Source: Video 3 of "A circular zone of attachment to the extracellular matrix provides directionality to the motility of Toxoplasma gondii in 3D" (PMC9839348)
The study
The authors film tachyzoites, the motile stage of this single-celled parasite, moving inside three-dimensional extracellular matrix gels, and map the forces the parasites exert on the gel. Tachyzoites have no cilia or flagella and do not form leading-edge protrusions. In 3D they travel along roughly helical paths.

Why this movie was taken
It is part of the basic description of how unmodified parasites move, before mutants are tested. One wild-type tachyzoite, about 7 µm long, is embedded in Matrigel and imaged by brightfield with a 60x objective. There is no fluorescent marker, so the grey levels are only optical contrast, and bright and dark edges can change with focus and orientation. There is one panel, a small grey crop on a black background. For brightfield, stacks of 21 planes 1 µm apart were taken about every 0.84 s; how the displayed image was made from each stack is not stated. The printed clock (h:min:s) runs from about 26.9 to 35.3 s. Scale bar 5 µm.

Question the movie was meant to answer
How does the parasite travel through the gel, and does its body outline change or stay the same as it goes?

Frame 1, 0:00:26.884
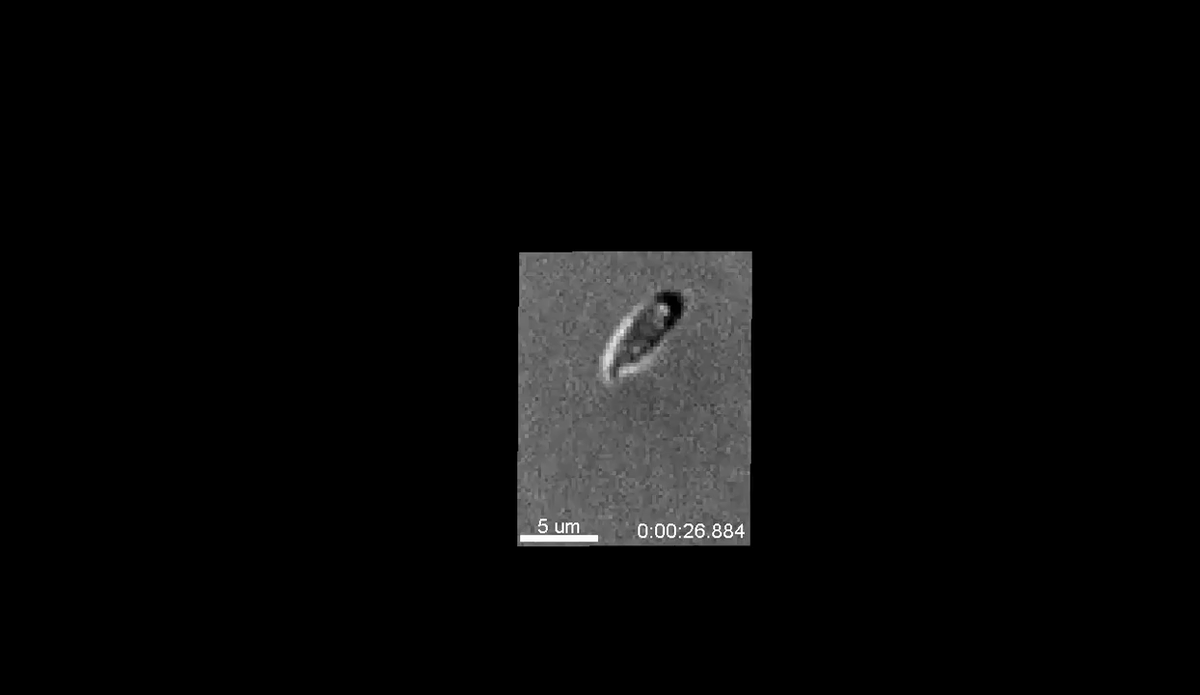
The cell is a single *Toxoplasma* tachyzoite, enclosed by Matrigel, and it has to move without cilia or a protruding leading edge. From other work, its motor lies just under the surface: myosin A, anchored in the flattened sacs of the inner membrane complex, drives short actin filaments rearward. These filaments couple to adhesins such as MIC2, secreted from micronemes at the apical end. When the adhesins grip the matrix, rearward force on them pushes the parasite forward. A basket of 22 spiralling subpellicular microtubules, together with the inner membrane complex, stiffens the body and gives it its crescent shape and polarity.

The movie asks whether this stiff cell glides through the gel as a fixed shape, or whether its body narrows or bends where it passes through the matrix.

At this moment the parasite is elongated and gently curved, about 7 µm long, with one tapered and one blunter end and no evident waist or protrusion. The tapered end is probably apical, and so would lead, but no conoid or organelle is resolved to confirm it. The strong bright and dark borders are optical, so they do not map membrane or adhesion. One frame cannot show whether the parasite is already gliding; this outline is the baseline for judging later shape changes.

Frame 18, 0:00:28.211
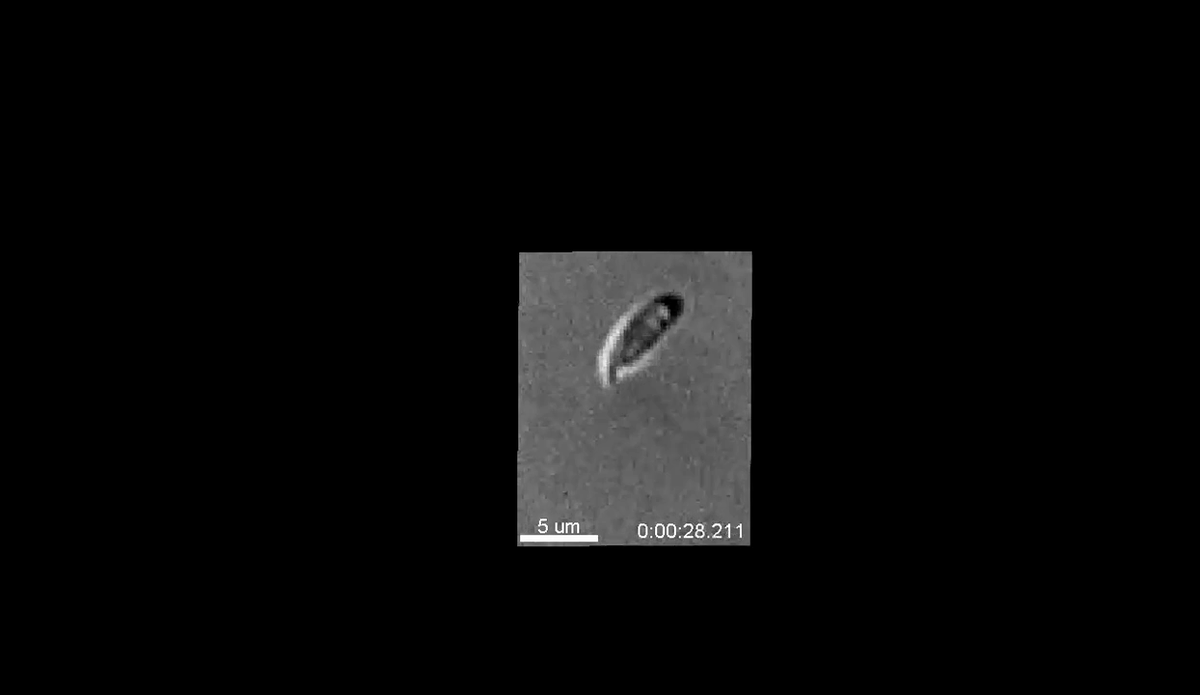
The parasite is almost stationary over these 1.3 s. Its tapered end shifts only about 0.3 µm forward and slightly sideways, mostly early in the interval, while the blunt end barely moves, and by the end the cell has stopped changing. Other work reports mean speeds of roughly 0.6–0.9 µm/s for wild-type tachyzoites in 3D Matrigel, with peaks near 2 µm/s (PMC3906025, PMC5473411), so this is not sustained gliding. The small shift favours the tapered end as the leading, apical one, but only weakly, since a slight tilt or focus change could produce much of it.

The parasite is probably in a pause, which in such gels commonly separates bursts of speed (PMC3906025). Its motor may be idle, or myosin A may be pulling on adhesins without enough coordinated grip on the matrix to move the whole body; brightfield cannot separate these. The body keeps its smooth, curved outline, with no waist or protrusion, as expected from its microtubule and inner-membrane scaffold. That says little yet about shape during travel, because the cell has hardly advanced.

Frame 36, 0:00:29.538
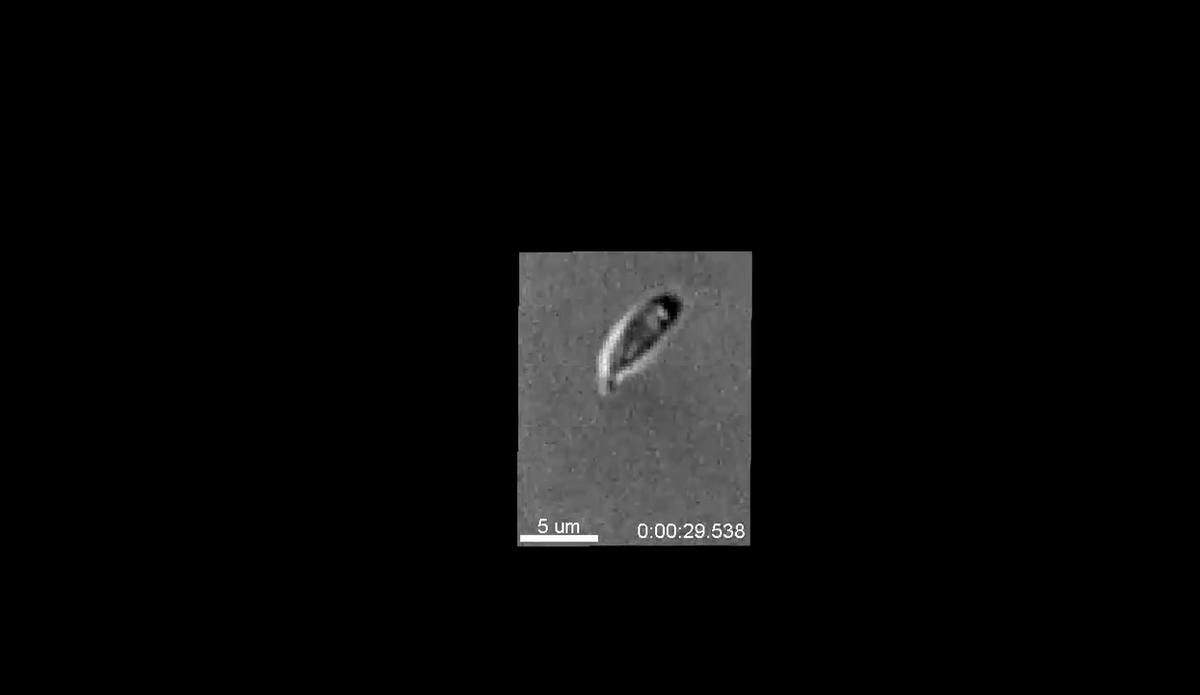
The parasite has begun to edge forward tapered end first, which strengthens the case that this end is apical. Its tip moves about 0.5 µm along the long axis, all after clock 29.1, while the blunt end follows by only about 0.1 µm. Probably, adhesins near the front have gripped the matrix and myosin A is drawing the cell forward against them.

The anterior part looks slightly longer and narrower at the tip, but no distinct waist forms. The unequal movement of the two ends could mean a small stretch or bend of the body, or the front swinging further into the image plane as the cell turns onto a helical path. Brightfield cannot separate these.

Before this step the parasite really was at rest: the new image at clock 28.65 shows the body displaced by less than 0.1 µm. The move is therefore a start from a pause, although images come only every 0.84 s or so and cannot show whether the start itself was abrupt or gradual.

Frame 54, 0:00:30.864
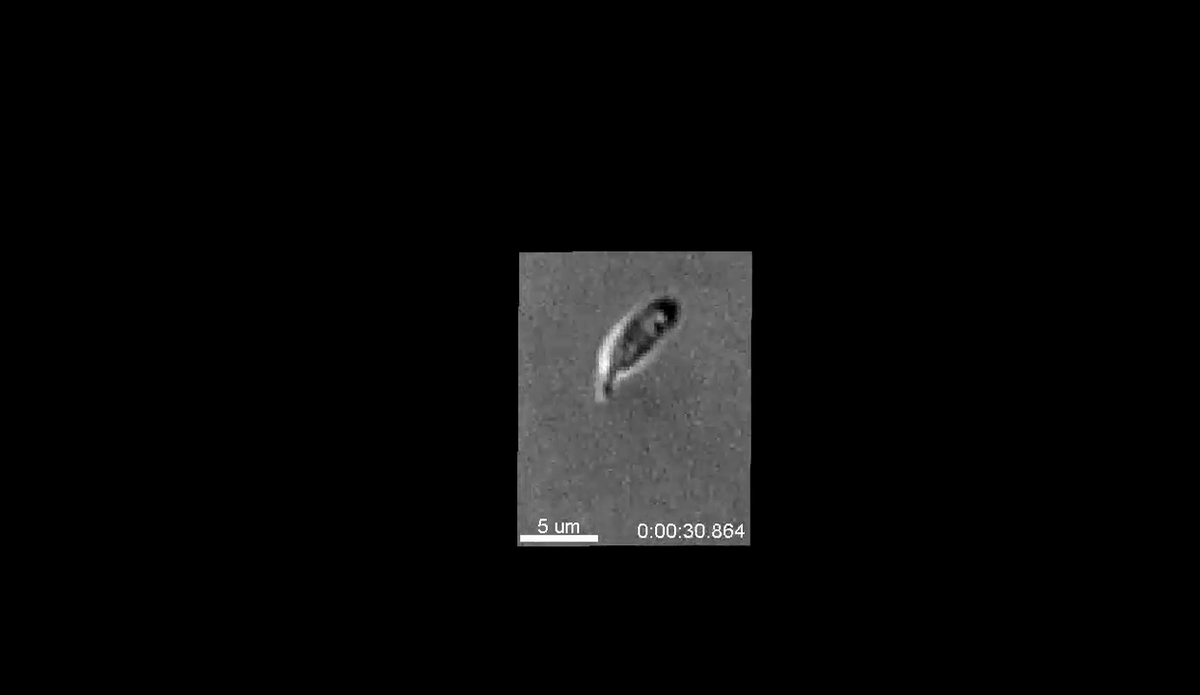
The parasite takes another short step forward, tapered end first, and its front now looks narrowed. Between clock 29.98 and 30.42 the tip advances about 0.5 µm and the pale region in the posterior cytoplasm also moves forward, so more than the tip is being carried along. The blunt end follows by only about 0.2 µm. A repeated step in the same direction makes a motor that is engaged but slow more likely than idle, probably with myosin A pulling against matrix-bound adhesins near the front.

The leading micrometre or so forms a slender beak, with a sharp shoulder on the concave side where the body widens. That shoulder stays nearly in place while the tip extends beyond it, as expected if the cell were starting to squeeze through a narrow zone fixed in the gel. This is tentative: bending, or rotation of the crescent into a helical turn, could look similar, and one new stack cannot decide. If the shoulder holds its place while the wider body passes, constriction is favoured.

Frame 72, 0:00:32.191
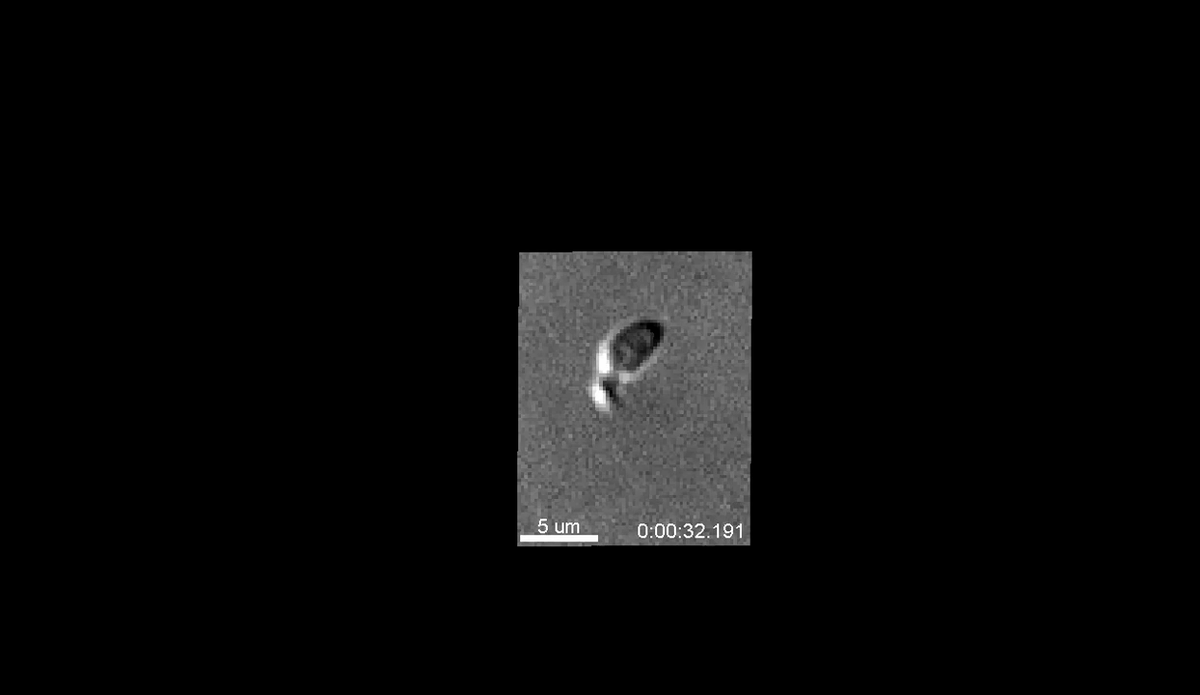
The parasite is now gliding through a constriction that stays put in the gel while its body passes. The notch stays at nearly the same place as the former shoulder and now indents both sides, and the part beyond it grows from roughly 2 to 2.5 µm, so the test set in the last note favours constriction. The blunt end advances about 1.7 µm in two steps, the tip only about 0.8 µm. At roughly 1 µm/s for the rear, this is real gliding.

A fixed notch fits a ring of adhesins gripping the matrix at one place while myosin A drives the body through it, much like the ring-shaped junction known from host-cell invasion. A tight pore in the gel could also pinch the cell, and brightfield cannot tell them apart.

The front has swung to a new angle, probably starting a helical turn. The rear looks shorter and plumper, from compression behind the notch or from tilt out of the image plane.

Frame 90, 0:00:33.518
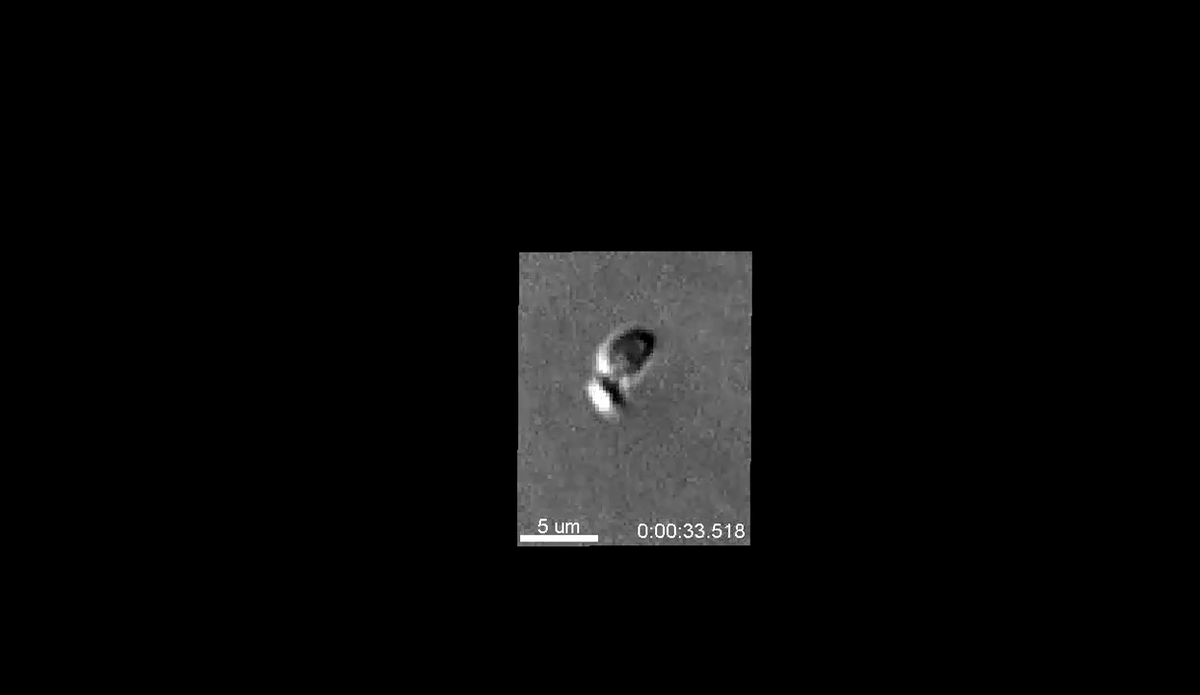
The parasite keeps driving its body through the stationary constriction, and the part already through is filling out. In a single step between clock 32.6 and 33.1, both ends advance about 0.7–0.8 µm, while the notch shifts by no more than about 0.2 µm. The portion ahead of the notch lengthens to nearly 3 µm and broadens, as the portion behind shortens from about 4.5 to 3.8 µm, the same amount the rear has advanced. A pale patch of cytoplasm behind the notch is carried up to it. This favours real passage over the tilt I considered for the shorter rear.

Because the front is now wide, the notch is no longer just the base of a slender apical tip. The pellicle is probably compressed locally and springs back after passing, as a stiff but flexible microtubule scaffold would allow. A fixed ring of adhesins, with myosin A pushing the cell through it, fits well, but a narrow gel pore still does too. No displacement of the gel is resolved here that could separate them.

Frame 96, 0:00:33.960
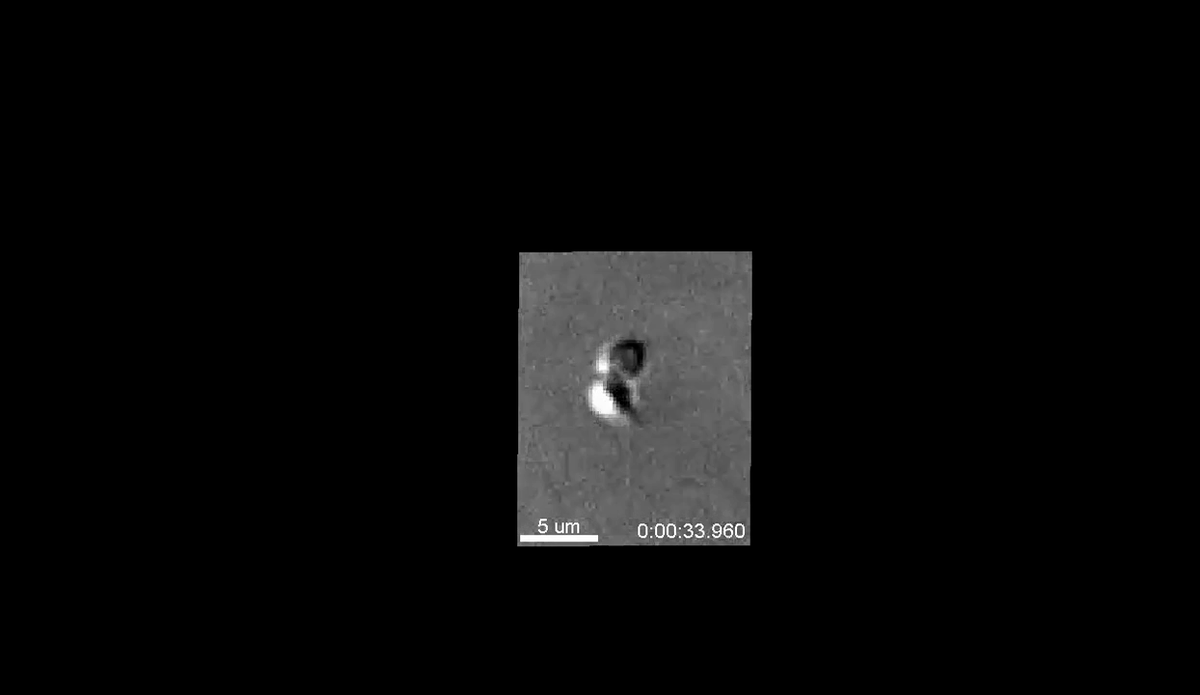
The parasite has pushed more than half of its visible body through the constriction, and the constriction has still not moved with it. In one step the blunt end advances about 0.9 µm, while the notch stays within about 0.2 µm of its old place. The part behind it shrinks from about 3.8 to 2.9 µm, matching that advance, and the part ahead becomes the larger lobe. A notch that has now run from near the tip to past mid-body cannot be a permanent feature of the cell; it marks a site in the gel.

The wide mid-body is pinched and then broadens beyond it, so the microtubule-supported pellicle probably yields locally and recovers. Myosin A is probably still driving the cell through an adhesin ring, though a gel pore remains possible.

The leading end also swings more than 1 µm sideways, consistent with a helical turn. The visible body looks shorter overall, probably because part of it curves out of the image plane.

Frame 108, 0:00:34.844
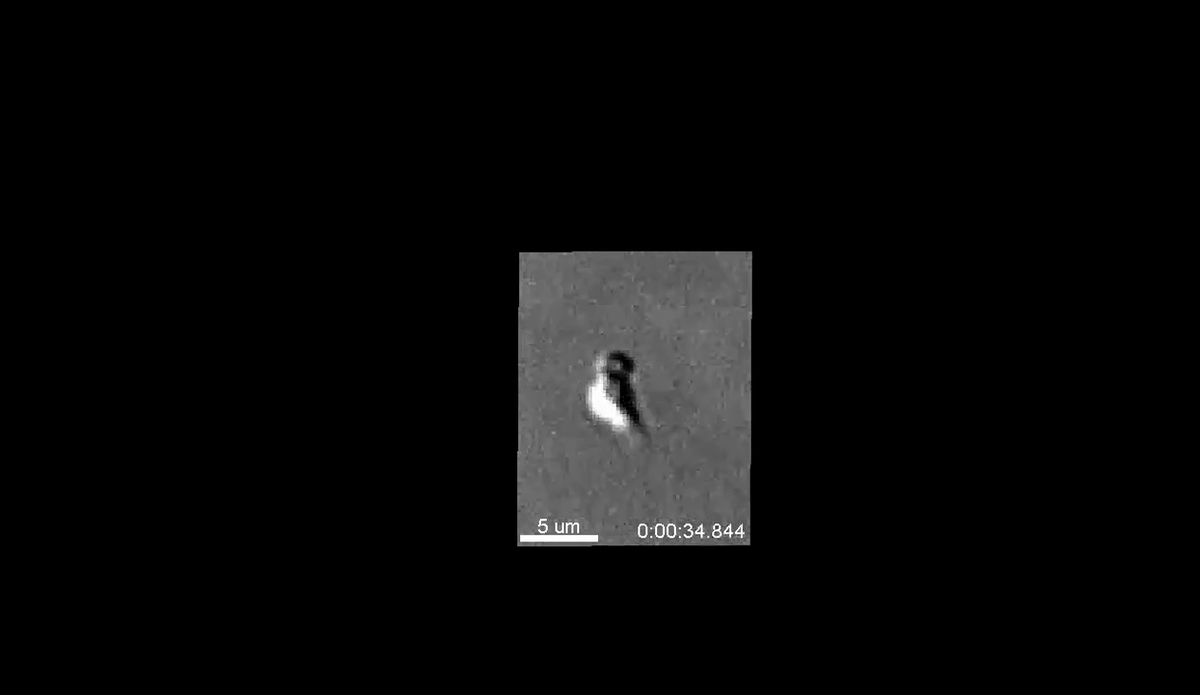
The parasite has drawn most of its remaining posterior through the constriction, which still holds its place in the gel. In one step after clock 34.4, the blunt end advances about 1.1–1.3 µm, faster than the 0.8–0.9 µm of earlier steps, while the notch stays within about 0.3 µm. The part behind shrinks from about 2.9 to 1.7 µm and becomes a small, narrower cap, so only a shallow waist separates it from the rest.

Propulsion therefore does not flag with little body left behind the notch. That fits an adhesin ring that myosin A drives rearward over the cell surface, although a gel pore would leave the same outline. The gain in speed may come from the tapering rear needing less squeezing. From other work, the microtubules end about two thirds of the way back (PMC3906025), so this last stretch is probably held mainly by the inner membrane complex and may deform more easily.

Beyond the notch, the body is broad and smoothly elongated, with a tapered front extending again by about 1 µm. This supports local pinching with elastic recovery by the pellicle. The visible body is also slightly longer, so its previous shortness was probably partly curvature out of the image plane, as suggested.

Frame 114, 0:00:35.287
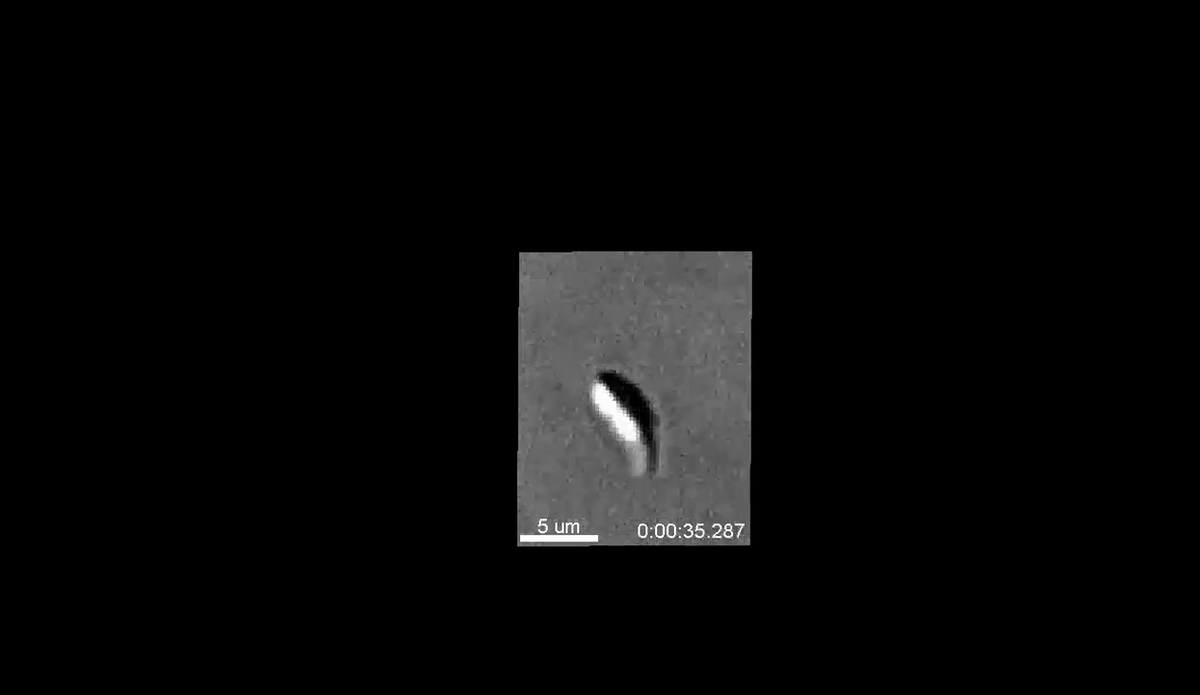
The parasite has cleared the constriction and recovered a smooth crescent shape. In a single step its blunt posterior advances about 1.4–1.5 µm, little more than in the step before, and now lies within about 0.4 µm of where the notch had been. No waist remains anywhere along the body. The notch therefore vanished as the last of the cell reached it, completing the evidence that it marked a fixed site in the gel.

The posterior cap has merged into a rounded rear, and the visible body is again about 7 µm long. The pellicle probably yielded elastically, so the shape change was local and reversible. The rear had already sped up while the waist was still present, so there is no sign of a sudden release; a tapering rear meeting less resistance, or stronger drive, would both give this. The true speed is uncertain: at one image per 0.84 s the step is about 1.7 µm/s, but the printed clock allows it only 0.44 s. An adhesin ring reaching the posterior and being released, or a pore being left behind, would both end this way.

The tip extends roughly 2 µm, but its faint front probably lies at another depth, so some of this gain may be the curved cell turning further along its helical path.

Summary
A *Toxoplasma* tachyzoite moves by gliding. From other work, myosin A beneath the surface drives actin and matrix-bound adhesins rearward, while microtubules and the inner membrane complex stiffen the body. Here the parasite advances about one body length, tapered, probably apical, end first. From 26.9 to about 29 s it pauses, then the front edges forward in small steps. By 30.9 s a slender beak and shoulder appear. By 32.2 s both sides are indented, and the rear advances at roughly 1 µm/s. Through 34.8 s the constriction stays nearly fixed in place while the portion behind it shrinks steadily and the portion ahead grows; the rear speeds up as little of it remains behind. By 35.3 s the rear has reached the site and a smooth, roughly 7 µm crescent returns. The pellicle probably yields locally and recovers elastically. An adhesin ring that myosin A drives rearward over the cell surface fits this, but a narrow gel pore does too.

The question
The parasite glides tapered end first, drawing its whole body through a constriction that stays in place, within about 0.3 µm, while the rear travels some 6 µm. Its outline changes locally and reversibly. It is smooth at 26.9 s, notched near the front at 32.2 s, notched behind mid-body at 33.96 s, and smooth again at 35.3 s. The movie answers the shape question clearly for this cell. It answers how the cell travels only in part: forward gliding is visible, but the turning front is merely consistent with a helix, because less than a full turn is seen in one plane. The frames show neither adhesins nor gel deformation, so the cause of the constriction stays open. In a companion movie a bead in the gel is drawn about 0.5 µm toward a passing parasite, which shows that a parasite can pull on its matrix but not that this notch does. Another companion movie shows a parasite with two constrictions at once, so this cell is not unique, but a few cells cannot show how common constrictions are.

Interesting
1. The body axis turns by roughly 65–70° between the first and last frames, with the bend near the constriction. The constriction may act as a pivot that sets helical turns. Confidence is low to moderate, since tilt contributes. Three-dimensional tracking of labelled pellicles could test whether turns coincide with constrictions.

2. The rear moves 0.8–0.9 µm in each of four steps, then about 1.1–1.3 and 1.4–1.5 µm as its last part passes. The speeding-up begins before the waist disappears, so falling resistance from the tapering rear, or stronger drive, fits better than a sudden elastic release. Confidence is low, with two steps, 0.84 s sampling and a last step of uncertain duration. Faster volumetric imaging of many passages, with beads in the gel, would show where acceleration starts.

3. Sustained gliding starts only once the front has narrowed. Forming an engaged constriction might be what switches slow creeping to productive movement. Confidence is low, since both could follow from rising motor activity. In other work, parasites lacking MIC2 start moving less often in 3D but reach normal top speeds (PMC5473411), so grip may matter most at the start. In a companion movie one myosin A-knockout parasite still moves its body past a stationary bend, but at only about 0.2 µm/s, so myosin A may set the speed without being the only source of force. Imaging tagged adhesins and actin during many starts, with and without myosin A, would test the order.

